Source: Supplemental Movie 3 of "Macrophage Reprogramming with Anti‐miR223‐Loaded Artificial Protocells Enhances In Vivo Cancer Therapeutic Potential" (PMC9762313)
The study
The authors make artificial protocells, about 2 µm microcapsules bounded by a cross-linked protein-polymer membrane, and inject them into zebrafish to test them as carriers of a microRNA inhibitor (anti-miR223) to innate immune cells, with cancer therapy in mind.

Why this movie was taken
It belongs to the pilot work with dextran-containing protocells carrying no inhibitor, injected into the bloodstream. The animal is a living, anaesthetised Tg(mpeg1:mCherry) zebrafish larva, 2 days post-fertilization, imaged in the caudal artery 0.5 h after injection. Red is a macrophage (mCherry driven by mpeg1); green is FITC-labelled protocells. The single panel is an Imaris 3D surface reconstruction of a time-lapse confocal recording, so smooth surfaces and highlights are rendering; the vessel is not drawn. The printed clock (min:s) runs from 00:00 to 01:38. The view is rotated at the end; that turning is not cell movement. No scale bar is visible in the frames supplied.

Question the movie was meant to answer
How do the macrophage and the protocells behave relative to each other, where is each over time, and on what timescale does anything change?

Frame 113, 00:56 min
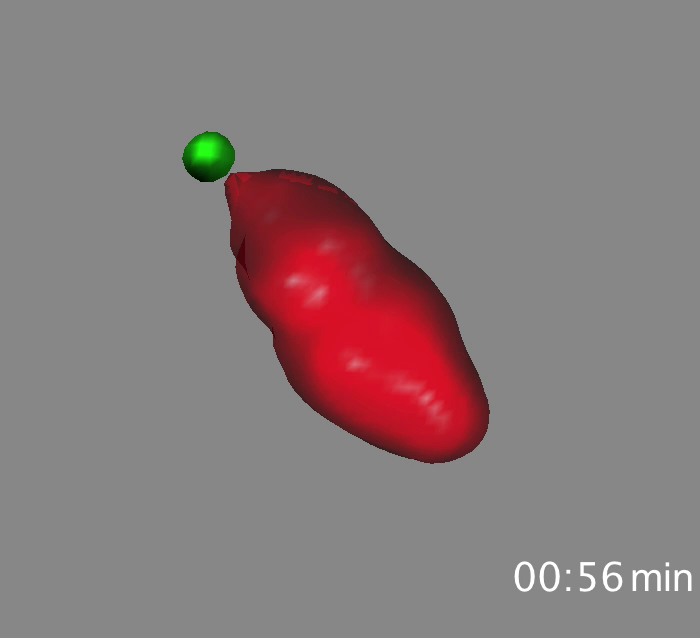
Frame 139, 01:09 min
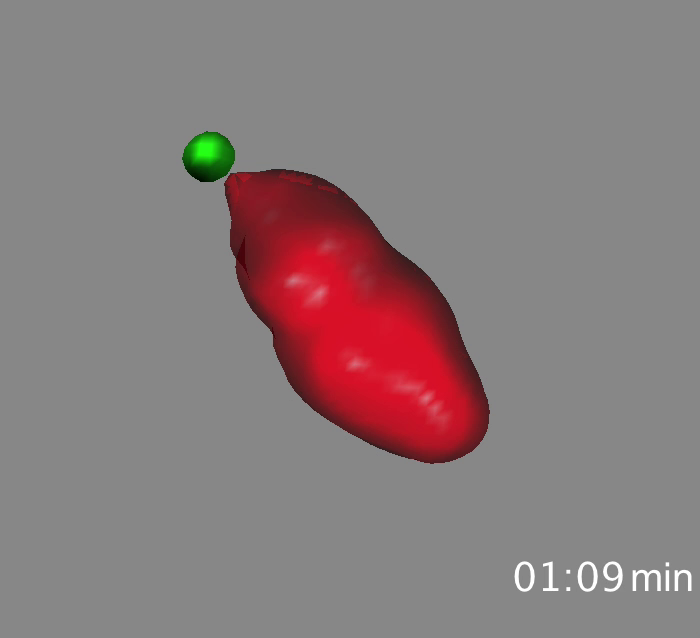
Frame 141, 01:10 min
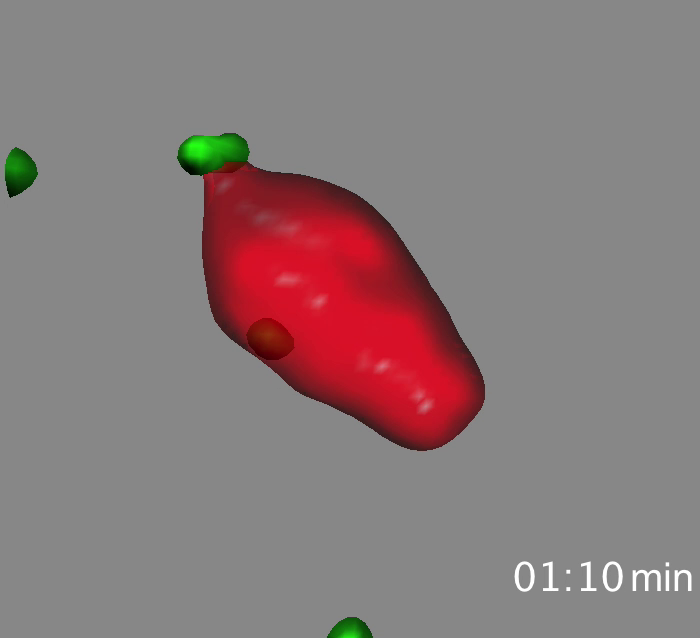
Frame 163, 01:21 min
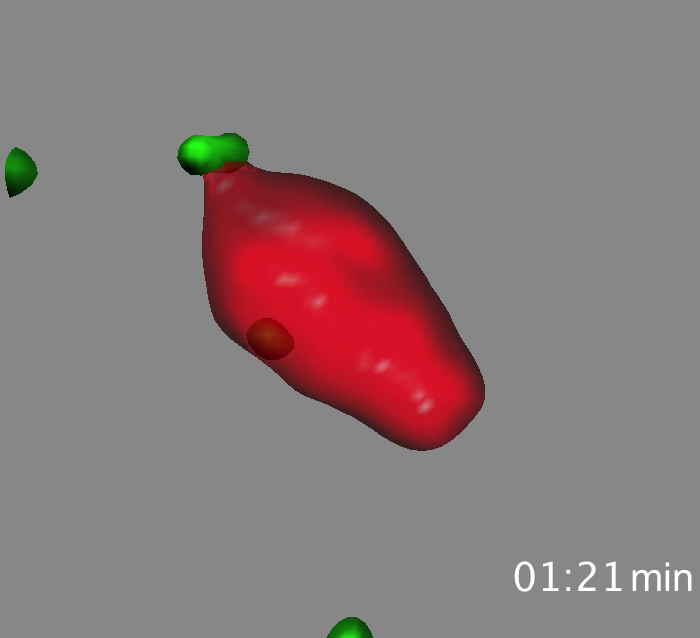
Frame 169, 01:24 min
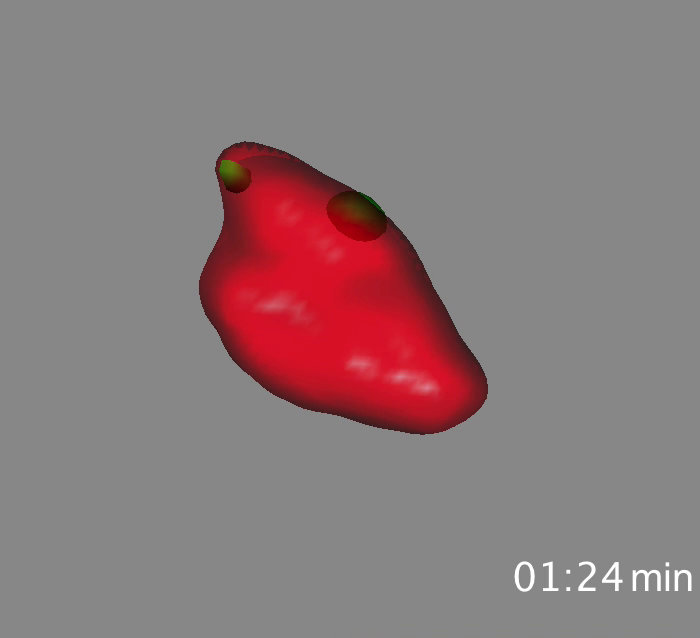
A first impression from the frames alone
Near-contact to apparent enclosure within tens of seconds, mainly by the cell moving over its target. Seen: the tip is at the capsule edge at 00:56, overlaps it at 01:10, has a FITC-labelled body within its outline at 01:24, and holds it well inside a rounded lobe at 01:38. The rotation keeps the body inside from every angle shown. That is about 42 s on the printed clock. The notes record a 9 s interval for the apparently matching Movie 5, which would give about 27 s. Known: engulfment of particles of a few micrometres usually takes one to several minutes in culture. Inference: this is uptake at the fast end, or a deep cup not yet sealed; intermittent detection limits identity tracking.

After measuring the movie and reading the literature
Macrophage swallows a held capsule within half-minute
In one filmed event, a zebrafish macrophage reaches a nearly motionless 2-3 micrometre capsule and encloses it within three imaging intervals (42 s on this movie's clock, 27 s on that of the apparently matching raw-style movie), a speed the paper already reports as under 30 s.

Two things cannot be tested here: whether the phagosome had sealed (no membrane, pH or PI3P reporter) and which clock is right (no raw timestamps). Everything below rests on one event.

In that event a macrophage in the caudal artery approaches a capsule that hardly moves, touches it and ends up with it inside. The first reader's description is right. The movie contains eight volumes, each held for 28 frames. The gap closes from 49.5 px to 1.4 px by 00:56; they touch at 01:10; the green body is wholly within the outline at 01:24 and deep within it at 01:38. The top of the cell advances about 2.3 um and the capsule moves about 1.3 um. The body remains inside the outline on rotation. The moment of contact depends on the surface threshold: Movie 5 suggests an edge gap near 0.8 um at the volume matching 00:56, so contact is only bracketed between 00:56 and 01:10.

Movie 5 shows less-processed fluorescence, and its third event is very probably the same cell. Sliding the eight outlines along Movie 5 gives a best start at 75.90 min, r=0.933 against 0.898 for the next of 13 offsets, and the doublet and passing capsule recur. Against this, only 5 of 8 single outlines pick their own volume, and the green channels correlate poorly. If the match holds, two things follow. First, the capsule stays within the red cell in 9 of 9 later volumes and moves with the cell when it shifts, which argues against a capsule lying beneath it; one large step near other capsules leaves some doubt about identity. Second, Movie 5 advances 9 s per volume, where Movie 3 and Figure 2G use 14 s, so the event took 27 s and not 42 s.

The biology is already in the paper. It states less than 30 s from contact to complete engulfment, citing this movie, and plots these very volumes in Figure 2G. It reports 3 min for human macrophages, and Movie 11 shows one such slower sequence. The nearest outside paper I opened, PMC9862770, gives a median near 155 s for what I take to be 2 um beads in culture. This event is faster, but one coarsely sampled event in another species and setting cannot support a general claim.

The interpretation is partly supported: fast uptake is likely, an unsealed cup remains possible, and no cause is tested. What remains is a possible labelling mismatch between two movies, which I did not find noted in the passages read.

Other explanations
(a) Deep cup not yet sealed at 98 s: about 25%. For: only one or two volumes after first enclosure, and only 2 px deep in Movie 5 at the volume matching 84 s. Against: 72 s of retention and movement with the cell.
(b) Capsule above or below the cell, overlapping only: about 5%. Against: rotation, movement with the cell.
(c) Identity swap with the second member of the 70 s doublet or a passer-by: about 10%. For: one body at 84 s. Against: a spot persists within about 1 um through 76.95 min.
(d) The 14 s clock is right and Movie 5's 9 s clock is wrong, or the two movies are not the same event: about 25%. For: Fig 2G prints 14 s and 42 s; 'less than 30 s' also fits 28 s if contact is counted from 70 s; weak single-volume matching. Against: the whole-sequence match and the even 9 s clock.
(e) A new fast mechanism: under 5%. The capsule was stationary for volumes before contact, so approach and engulfment are separate.

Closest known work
PMC9762313 (opened by passages, source): same event, same claim, same timescale; nothing biological is left as new.
PMC9862770 (opened by passages; nearest outside paper): 2 um IgG/BSA beads fed singly to cultured macrophages; half the median adhesion-to-completion time is 77.5 s, so a median near 155 s for panel (a), which I take to be the 2 um beads. Same: particle size and contact-to-completion timing. Differs: culture, opsonised beads; about 4-6 times slower than this single event.
PMC8191298 (opened by passages): red-cell phagocytosis takes a few minutes, with critical steps lasting seconds.
PMC7262594 (opened by passages): fly macrophages move toward and envelop corpses in vivo; no matching duration found.
PMC6783440 (search listing only, not opened): capture of circulating yeast by Kupffer cells.
Left as new: only a possible clock mismatch between two movies of this paper.

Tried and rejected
First registration of Movie 3 to Movie 5 failed with an error on a crop that was too small. The second hit its scale limit; its red match already peaked at frame 2316 (0.888 versus 0.872 next), but green agreement was at most 0.08. The wider silhouette-only search had 12 wrong offsets as controls; single-volume matching put only 5 of 8 at their own volume. Capsule shrinkage or dimming on uptake: rejected as rendering or projection. Timing Movie 5's first two events: abandoned, crowded. Movie 6 as timing control: too coarse. Not run: a membrane, pH or PI3P test (no such data) and raw timestamps (not supplied).

